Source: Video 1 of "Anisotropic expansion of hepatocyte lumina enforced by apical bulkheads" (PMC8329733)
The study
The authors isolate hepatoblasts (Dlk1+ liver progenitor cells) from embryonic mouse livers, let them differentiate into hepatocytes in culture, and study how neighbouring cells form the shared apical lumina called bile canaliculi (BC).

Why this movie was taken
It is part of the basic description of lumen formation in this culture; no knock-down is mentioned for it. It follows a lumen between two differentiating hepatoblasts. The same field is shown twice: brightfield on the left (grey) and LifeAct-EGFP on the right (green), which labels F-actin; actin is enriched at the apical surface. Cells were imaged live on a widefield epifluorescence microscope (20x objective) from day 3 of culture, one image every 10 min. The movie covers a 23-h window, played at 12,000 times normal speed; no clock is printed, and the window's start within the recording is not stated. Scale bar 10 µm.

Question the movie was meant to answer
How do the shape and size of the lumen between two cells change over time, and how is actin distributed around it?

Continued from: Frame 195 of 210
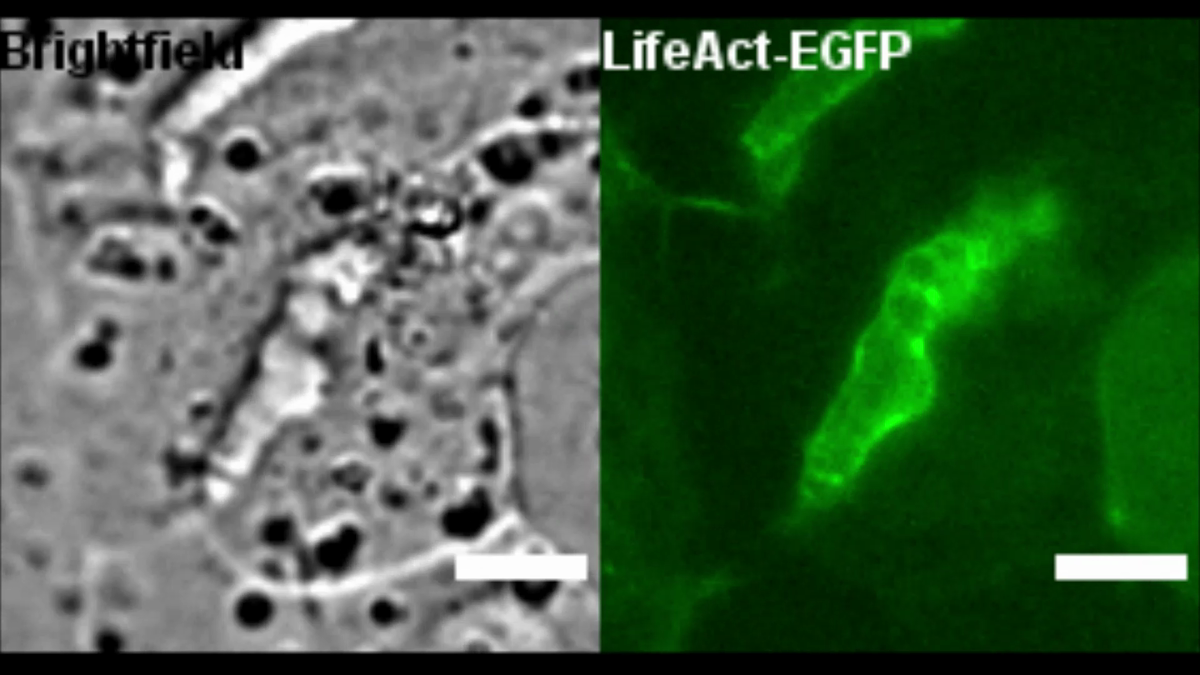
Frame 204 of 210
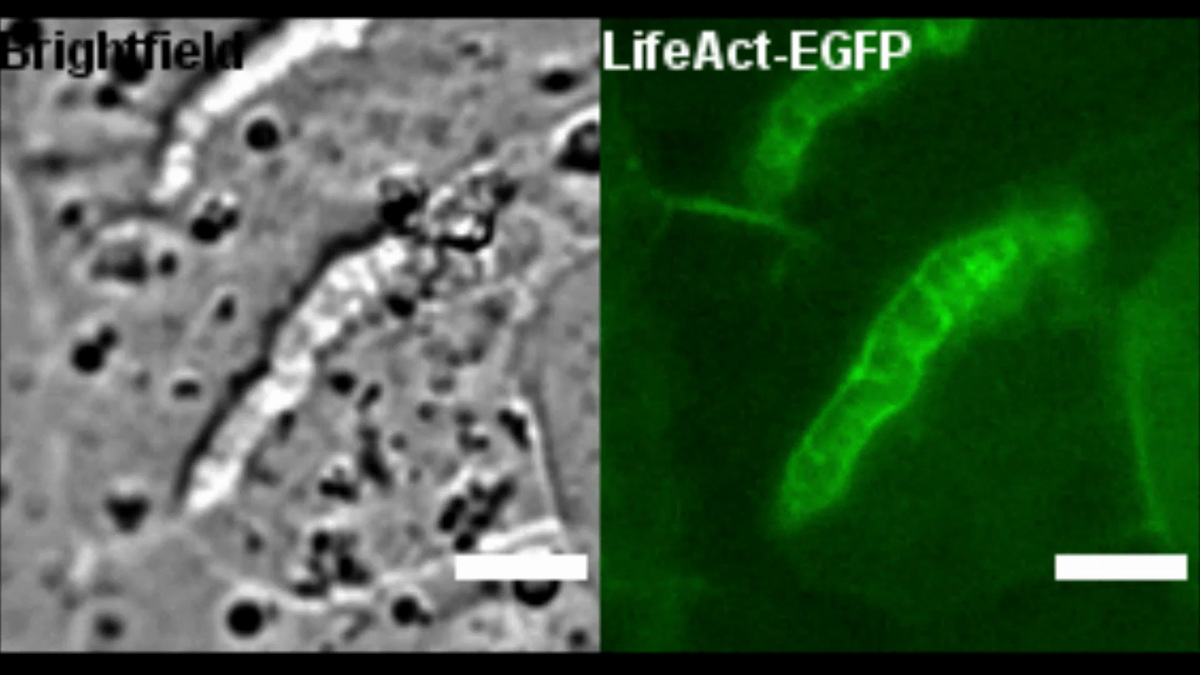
The canaliculus has drawn in its bulge and become a fairly even, gently curved tube, with transverse ribs in both its upper and middle parts. Over about an hour the bulge narrows from roughly 7 to 5.5 µm, mostly in the first 40 minutes, while the constricted upper bead opens into a broad refractile segment. The lower arm later widens from a ribbed, tapered tip to a blunt end, and the refractile lumen lengthens from about 22 to 26 µm. Contraction of the middle pushing fluid toward both ends would explain this order and supports one connected lumen, although depth changes could contribute. This ends the long plateau in length.

Actin bars, some oblique, now cross the upper and middle tube and match dark bands in the refractile lumen, so folding returns as the bulge disappears. The neighbouring canaliculus becomes similarly segmented, which makes folding look like a shared behaviour.

Actin still runs into the patch beyond the upper end, but the refractile space stops short of it, so fusion is not shown.

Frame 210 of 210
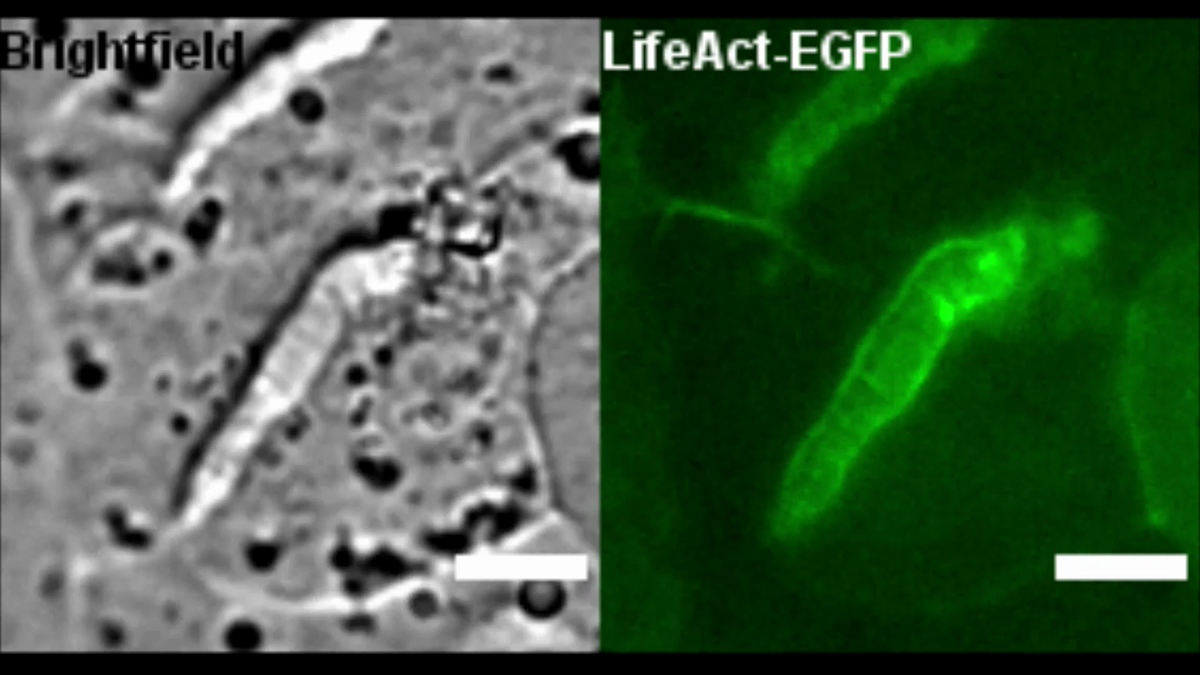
The canaliculus ends the movie by clearing most folds from its middle and drawing its lower arm to a point. Within the first 20 minutes of this 40-minute interval, the closely spaced actin ribs there give way to one or two thin transverse lines, and the refractile lumen becomes a smooth panel 5.5–6 µm wide. The lower tip advances roughly 1–2 µm along the contact as it narrows, keeping fine actin mesh. Actin then concentrates on the inner side of the upper bend, which sharpens; local contraction there is probable. The neighbouring canaliculus also smooths and tapers, so a shared focus change may contribute. Actin still links to the patch beyond the upper end, without visible lumen fusion.

Over 23 h, a lumen 4–5 µm across became a tube roughly 28 µm long but mostly 4.5–6.5 µm wide. Its actin rim persisted while folds came and went. Folding probably favours elongation by restraining width, as lumina in this type of culture expand evenly when the folds are lost (PMC11607689), but this movie alone cannot show that it is required.

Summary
Two differentiating hepatoblasts share an apical domain inside their contact. Actin-rich cortex surrounds a refractile, probably fluid-filled lumen. Its shape likely reflects secretion pressure, membrane supply and cortical resistance, none measured here. Times are approximate, from the movie's start.

The lumen began 4–5 µm across and rounded within 1 h. By 3 h it was an oval about 9 µm long, and by 4 h transverse actin strands laddered it. These faded as one wall bulged at 5 h. It then elongated along the contact, to 13 µm at 8 h and 18 µm at 10 h.

Length stayed near 20 µm from about 11.5 to 20.5 h while the wall kept remodelling. Constrictions opened by 13 h, ribs spread by 16 h, and a one-sided comb formed around 19 h beside a bulging smooth wall. The area of the outline held near 97–100 µm² until about 16 h, then rose to about 125 µm² by 20.7 h as the middle swelled to nearly 8 µm. The middle then narrowed as both ends extended. By 23 h the lumen was a bent tube roughly 28 µm long, with its middle 5.5–6 µm wide.

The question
The movie answers this clearly for this lumen's projected outline and partly for its mechanism. The lumen elongates at least fivefold along the contact while mostly staying 4.5–6.5 µm wide, so it becomes a tube, not an expanding sphere (frames 1, 48, 121, 210). Growth is uneven: it includes bulges, bends and a plateau in length of about 9 h, during whose last third it still grew in width.

F-actin marks the rim throughout, exceeding most remaining contacts. Its distribution changes from a compact ring to a one-sided band (48), a nearly even rim with fine mesh (121), a comb of bars (172), and a rim with a few transverse lines (210). Widefield imaging leaves volume, depth and compartment sealing unresolved, and one lumen cannot establish generality.

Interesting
Transverse actin folds repeatedly form and clear, matching dark notches in the lumen (172). They are probably apical bulkheads, which other work shows to be paired, junction-linked extensions of both cells; cutting one by laser widens the lumen locally, so they bear load (PMC9930133), and their loss after Rab35 silencing goes with even expansion (PMC11607689). Here, fading folds accompanied the bulges at 5 and 20.7 h, and new ribs accompanied late narrowing. I am fairly confident of the identity, less that fold loss caused these bulges. What this movie adds is turnover within tens of minutes; live junction and actin markers in three dimensions could show whether single folds dissolve or merge.

The smooth, bulging wall switches sides: it faces one way at frame 48 and the opposite way at 172. The two cells may alternate in cortical stiffness, but a tilted or rotating lumen would show shared folds along one edge and look the same. Confidence is low to moderate. Mosaic labelling of each cell's actin and myosin would test this.

During the plateau, swelling moves between middle and ends, first at nearly constant area, suggesting fluid redistribution in one connected lumen. Later swelling adds area without length, so elongation seems to need more than fluid entry. Confidence is low to moderate. Three-dimensional volume imaging, photobleaching of a luminal dye and altered secretion would test it.

